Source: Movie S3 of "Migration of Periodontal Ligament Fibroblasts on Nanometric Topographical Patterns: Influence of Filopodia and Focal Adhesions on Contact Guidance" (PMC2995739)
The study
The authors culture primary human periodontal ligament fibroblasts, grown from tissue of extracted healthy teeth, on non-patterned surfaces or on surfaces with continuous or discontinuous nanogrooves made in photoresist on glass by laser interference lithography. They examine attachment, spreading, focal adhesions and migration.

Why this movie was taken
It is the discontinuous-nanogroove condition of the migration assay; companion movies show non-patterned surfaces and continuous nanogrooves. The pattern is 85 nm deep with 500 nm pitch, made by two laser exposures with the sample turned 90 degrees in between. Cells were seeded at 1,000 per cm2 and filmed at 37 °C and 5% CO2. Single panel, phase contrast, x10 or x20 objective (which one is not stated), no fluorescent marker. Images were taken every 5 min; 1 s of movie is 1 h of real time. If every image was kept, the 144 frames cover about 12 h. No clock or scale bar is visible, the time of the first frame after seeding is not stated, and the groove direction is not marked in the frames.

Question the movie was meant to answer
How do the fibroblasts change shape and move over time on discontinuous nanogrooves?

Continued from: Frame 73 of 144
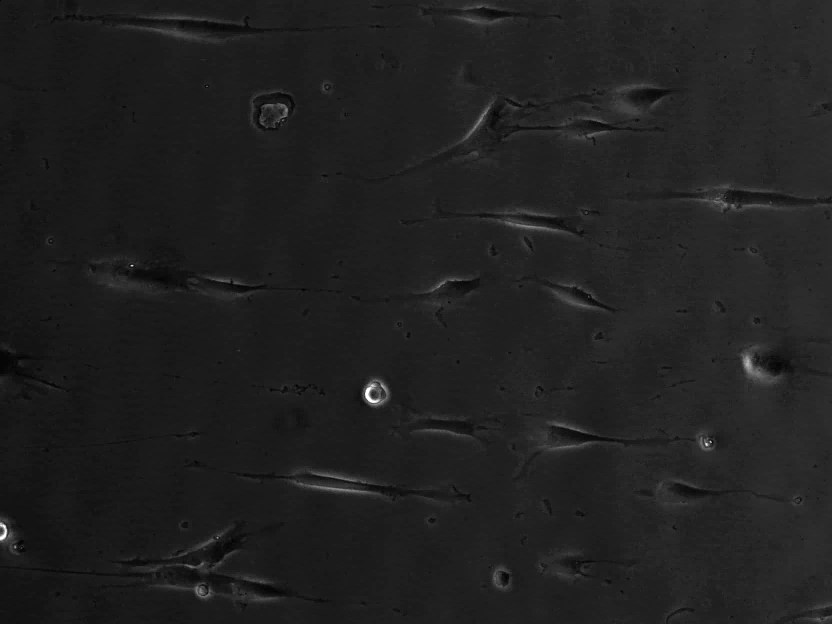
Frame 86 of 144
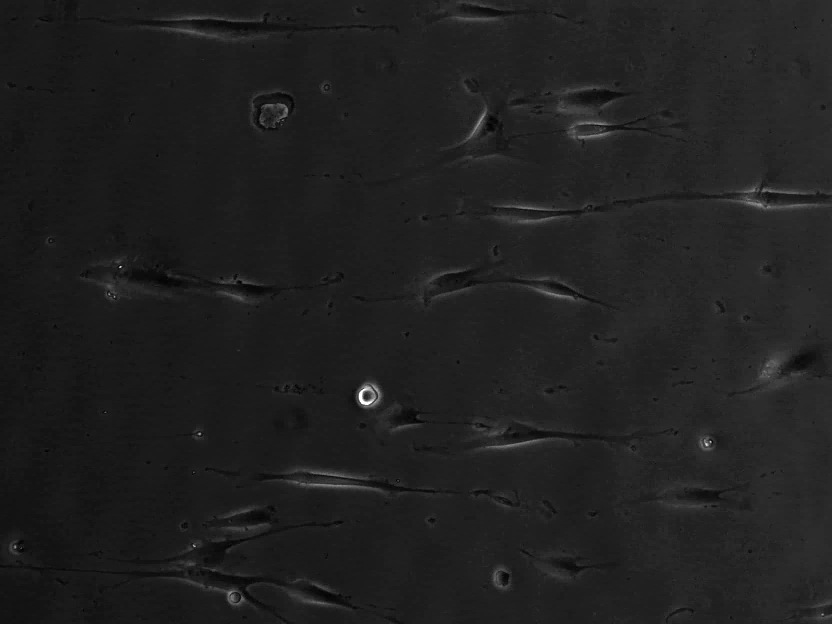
The fibroblasts spend this hour exchanging end-to-end contacts. The far-right spindle and its left neighbour extend toward each other, their processes bending off the shared axis to meet. The small oblique cell sends its left process onto the mid-field pair's right member, which raises an oblique process of its own, withdraws it, and starts another; that cell's old thread to the left member seems to have parted. Contact may steer these tips more than the pattern does, but chance encounter is possible. In contrast, below the bright round cell, the small spindle draws back leftward after its right neighbour's advancing end reaches it; contact inhibition or ordinary rear release could explain this.

The lower upper-right spindle stretches between attachments, then frees itself from the upper-middle cell within about ten minutes, probably by adhesion failure. One cell of the lower-left cluster emerges from the overlap, balls up, then re-flattens separately as a short, nearly aligned spindle; it is probably the cell that had crawled in from the right.

The broad right-hand cell re-spreads undivided, slowly and obliquely, so its rounding was contractile release. The leftward crawler's tail disappears except for its stationary tip, supporting a stranded remnant.

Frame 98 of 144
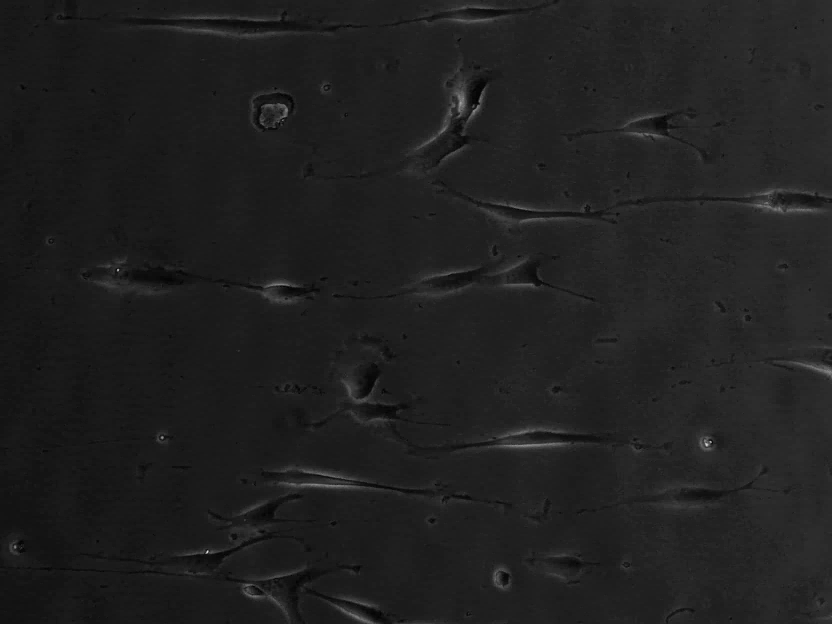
The bright central cell finally spreads, showing that it was viable despite staying round for over seven hours. It first deforms, with a small bulge on the side facing the spindle below, then throws out a thin rim on the opposite side and flattens within about 20 minutes, before becoming lopsided with a broad front across the shared axis. The small spindle below touches it around the onset and may have triggered spreading, but timing alone cannot show that; the front faces away from the contact, as in contact inhibition of locomotion (PMC4761371). As with the earlier disc, spreading precedes any alignment.

Contacts now reshape neighbours strongly. The upper of the two upper-right spindles glides onto the upper-middle cell behind a broad front, then within about two intervals swings upright against it, probably after its rear detaches. Its partner crawls the opposite way, to the right, with a forked front.

The far-right spindle's left neighbour loses its aligned process but keeps a growing oblique one that reaches toward the upper-middle cell, so off-axis attachments are not always the weaker ones. The two top spindles meet end to end without visible recoil.

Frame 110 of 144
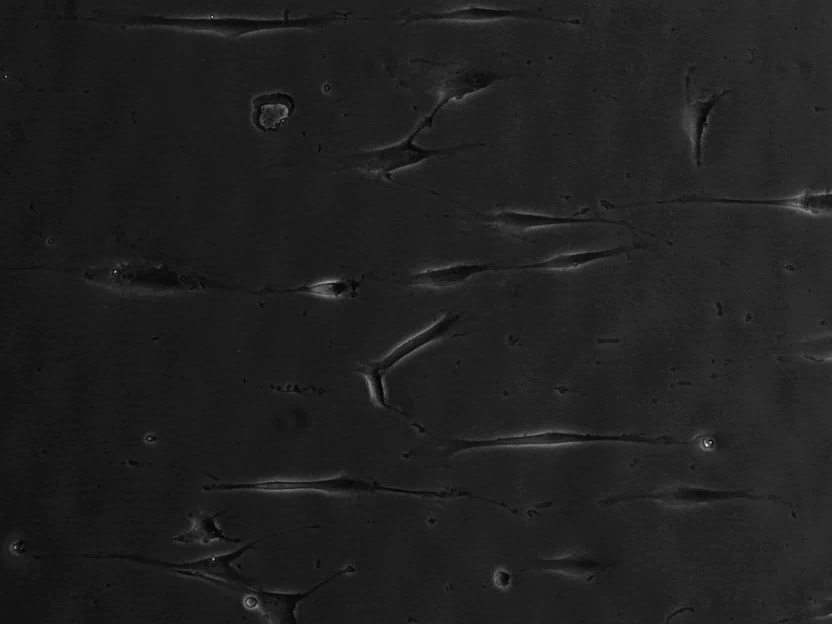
The newly spread central fibroblast polarises, but not along the shared axis. Its broad front collapses into an oblique rod within about ten minutes. The tip then forks, loses its upright branch within about 10 minutes, and extends up and right. Its smaller neighbour stays attached, then gives up its aligned left process and swings almost upright against it at the end of the hour. Cell–cell adhesion probably transmits tension that outweighs guidance here.

The fork-fronted cell at upper right drops its long aligned tail within about two intervals and pivots across the axis with no neighbour evident at that moment, so loss of a rear anchor can also undo alignment.

Elsewhere alignment recovers. The small mid-field cell loses its off-axis process and becomes a nearly aligned spindle, and the far-right spindle's left neighbour abandons its oblique process, so that attachment proved temporary. The upper-middle pair moves apart gradually, leaving a thin connection between the bodies.

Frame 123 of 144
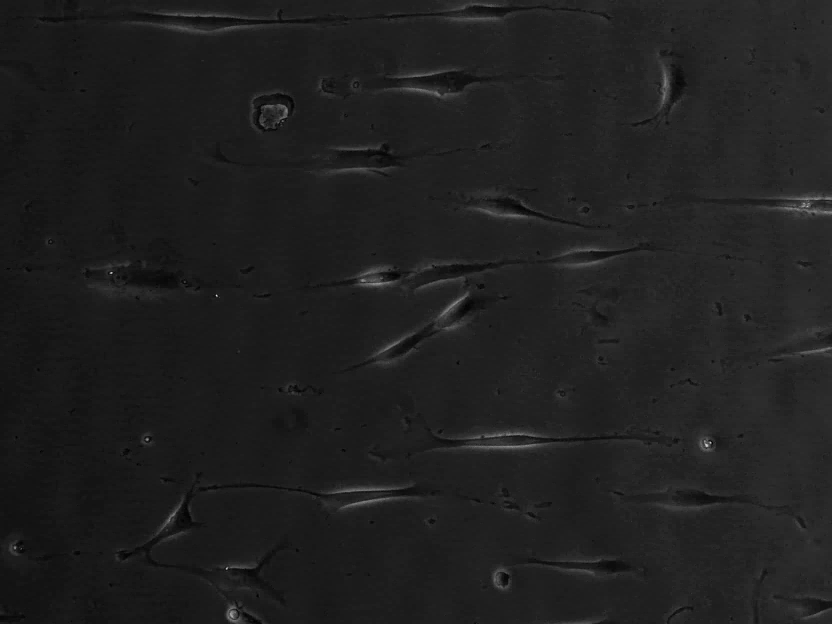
The upper-middle pair shows how contact and guidance compete. Both fibroblasts first grow processes along the shared axis while a thin oblique bridge still joins them. The bridge is then lost within about ten minutes, and both become aligned spindles. This supports the idea that cell–cell tension had been holding them off-axis, although aligned protrusion began before release.

The central pair keeps its contact and stays oblique. The larger cell shoots a long process with a fan-shaped tip along the axis within about ten minutes, but its body does not follow: the process thins to a thread over half an hour, breaks, and strands the fan. The body meanwhile turns toward the spindle above, which sends a lamella down and withdraws it by the end; contact-triggered retraction is possible. The smaller cell releases its lower process, shortens, then swings into line with its neighbour over about 35 minutes.

Other contacts form along the axis: the small mid-field cell glides rightward to complete a three-cell row. At lower left, a compact cell elongates obliquely and bridges two neighbours. The upper-right cell turns partly back toward the axis, then curls upright within about ten minutes, so its realignment was not stable.

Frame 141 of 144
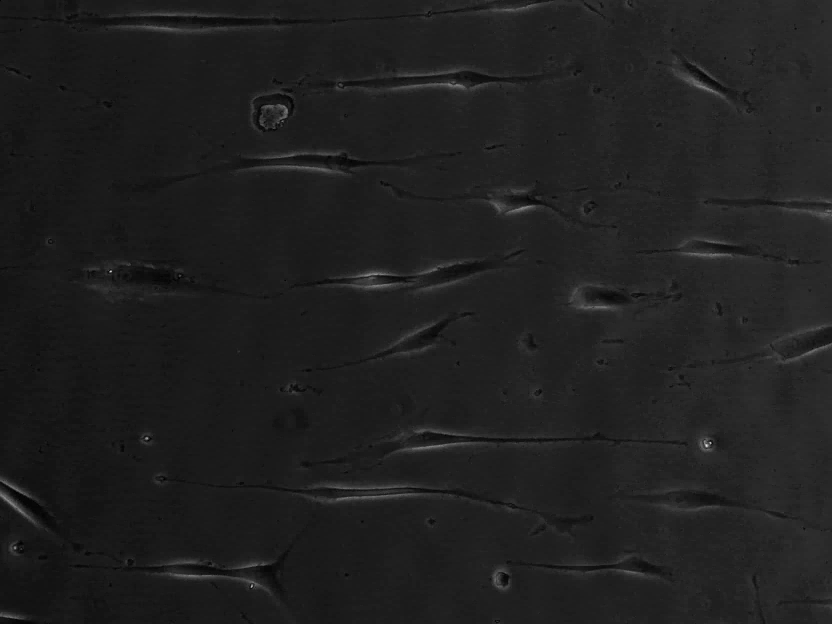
The fibroblasts spend this hour and a half breaking contacts, and those released mostly return to the shared axis. In the central pair, the upper-right cell first sends an aligned process rightward for about half an hour, while its body is still joined to its neighbour. It then pulls free within about 20 minutes and lands as a compact, aligned cell with a bright rear. Probably its new front anchored and generated traction until the cell–cell contact gave way. The partner left behind stays somewhat oblique, so losing contact does not guarantee realignment.

At lower left, the bridging cell loses its oblique link to the long spindle and balls up within about one interval, still tethered to its forked neighbour along the axis. It then re-spreads along that tether over about 30 minutes, so either the pattern or the retained contact could set its new direction.

The three-cell row breaks twice: its left member balls up and parts from the middle one for about half an hour before reconnecting, and its right member collapses within one interval, then glides on rightward. The curled upper-right cell straightens but stays oblique without a touching neighbour, so guidance remains a bias to the end.

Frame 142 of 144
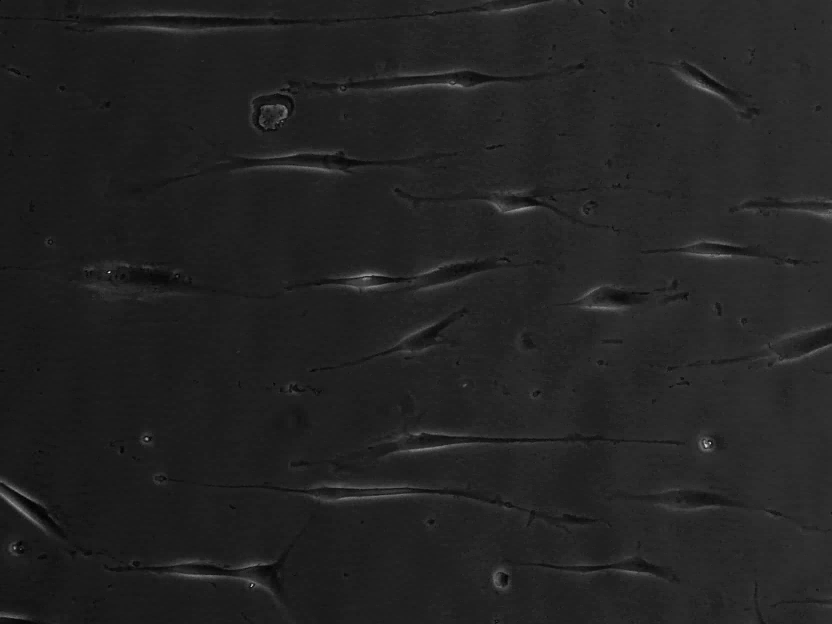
The freed fibroblast from the former central pair begins to repolarise within this single interval. Its rounded, bright rear becomes a tapered end with a thin process along the shared axis, while its opposite end stays extended. The thin tip lies beyond the earlier rear edge, so this is probably new protrusion along the pattern, although a tail too thin to resolve before could also have become visible. Its former partner shortens a little but remains oblique, so renewed alignment still differs between the two.

Elsewhere, small releases and extensions continue along the axis. The spindle at the right edge pulls in its leftward tip, and the forked cell at lower left shortens its left tail, both consistent with local adhesion failure under tension. The right member of the touching mid-field pair loses its oblique tip while a thin, nearly aligned one remains, again fitting weaker off-axis anchorage there. The contact within that pair holds.

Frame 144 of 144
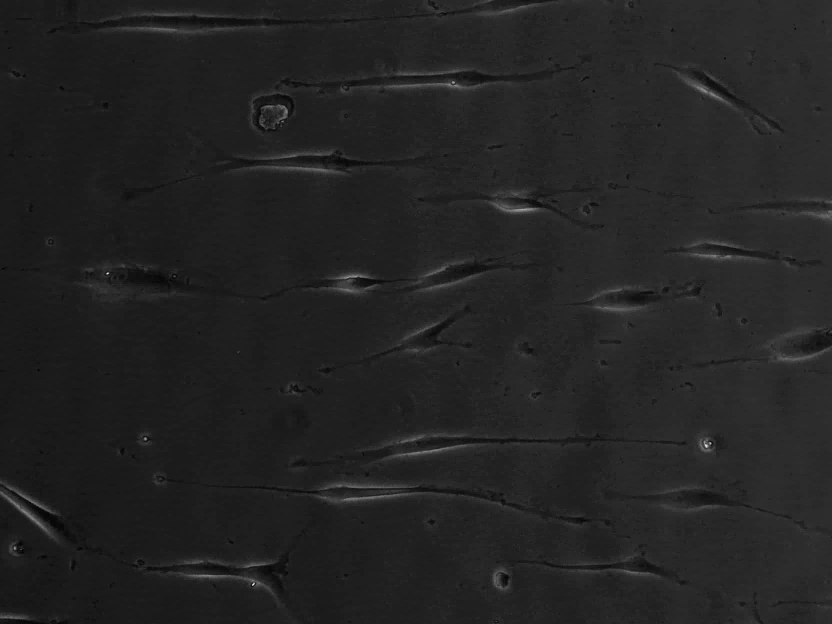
The fibroblasts end the movie still testing several adhesions at once rather than settling into a fixed shape. The oblique cell left behind by the central pair grows a thin branch along the shared axis over about ten minutes, while its longer oblique process holds and its left tail draws in slightly. Competing attachments probably pull on it, and which will win is unresolved. Its former partner keeps lengthening along the axis.

Guidance still fails elsewhere: the isolated upper-right cell extends a forked tip further obliquely. Aligned tails also yield, in the lower-left forked cell, the small right-hand spindle and the cell below the upper-middle spindle, so alignment does not protect an attachment. The mid-field pair's left member reaches the next cell's tail along the axis, apparently touching it.

Over the movie, most of these cells return to one axis but travel both ways along it. Interrupted grooves probably bias protrusion and re-spreading, while tension and neighbours can override them; comparison with the companion surfaces is needed to attribute this to the pattern.

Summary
Periodontal ligament fibroblasts crawl by extending and anchoring a front, then releasing a rear held under tension; integrin adhesions and actomyosin probably drive this, though neither is labelled. At the start, cells were a mixture of broad, angular, spindle-shaped and round forms. By about 3 h most spread cells were spindles along one shared axis, travelling both ways along it. Stretching was gradual, whereas release and collapse often took one or two 5-minute intervals, with re-spreading afterwards. Some rears instead slid slowly or left strands behind. One cell rounded gradually from about 4.25 h and divided obliquely by 5.25 h; one daughter quickly re-spread along the mother's tether, nearly on the axis. A long-rounded central cell spread between about 7 and 8 h. From about 6 h contacts increased, and between about 8 and 10 h several touching cells, and at least one without a neighbour, lay oblique or upright. Three cells realigned after contacts broke, around 10–11.5 h, though one partner stayed oblique. At the end most, but not all, were aligned spindles. Times assume every image was kept.

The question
The movie answers it largely. Cells elongate into spindles (frames 1 to 38), stretch and release repeatedly (frames 14–60), migrate both ways along one axis, and largely regain that axis after rounding or contact (frames 64–67 and 110–144). On a scale where 0 is random and 1 is perfectly parallel, elongated cells score about 0.9–0.95 through the first 8 h, dip to about 0.8 during the contacts of frames 98–109, and recover to about 0.9. Of hour-long moves large enough to count, 87% lie within 30 degrees of the axis, split roughly evenly between the two directions. In the companion movie on a non-patterned surface the same measures give about 0.1–0.3 and 32%, so the shared axis is not a general habit of these cells; continuous grooves also give one axis. The companion fields are few and small, groove direction is unmarked and adhesions are unlabelled, so the pattern is the likely cause but its mechanism is not shown.

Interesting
Cells share one dominant axis although the pattern came from two perpendicular exposures. The two directions may differ in depth or continuity, leaving one stronger cue. On other ridged surfaces adhesions lengthen freely along ridges but are confined across them, and shallower patterns are predicted to guide less (PMC5394287). The shared axis is clear, its cause uncertain. Atomic force microscopy registered to cell tracks, and rotating the sample, would test this.

Cell contacts appear to override alignment: the upper-middle pair stayed oblique while bridged, then aligned after the bridge was lost (frames 98–123). Tension through cell–cell adhesions is plausible, with moderate confidence, because aligned protrusion began before release and some cells turned without neighbours. Laser-cutting bridges, traction microscopy or blocking cadherins would test it.

The dividing cell's tether may store orientation: its cleavage was oblique, yet one daughter re-spread along the tether (frames 64–67). Retraction fibres are known to guide daughters back to the mother's shape in other cells (PMC7614879), but this is one division, so confidence is low here. Many divisions should be filmed with labelled integrin and actin on patterned and flat surfaces, cutting tethers during mitosis.

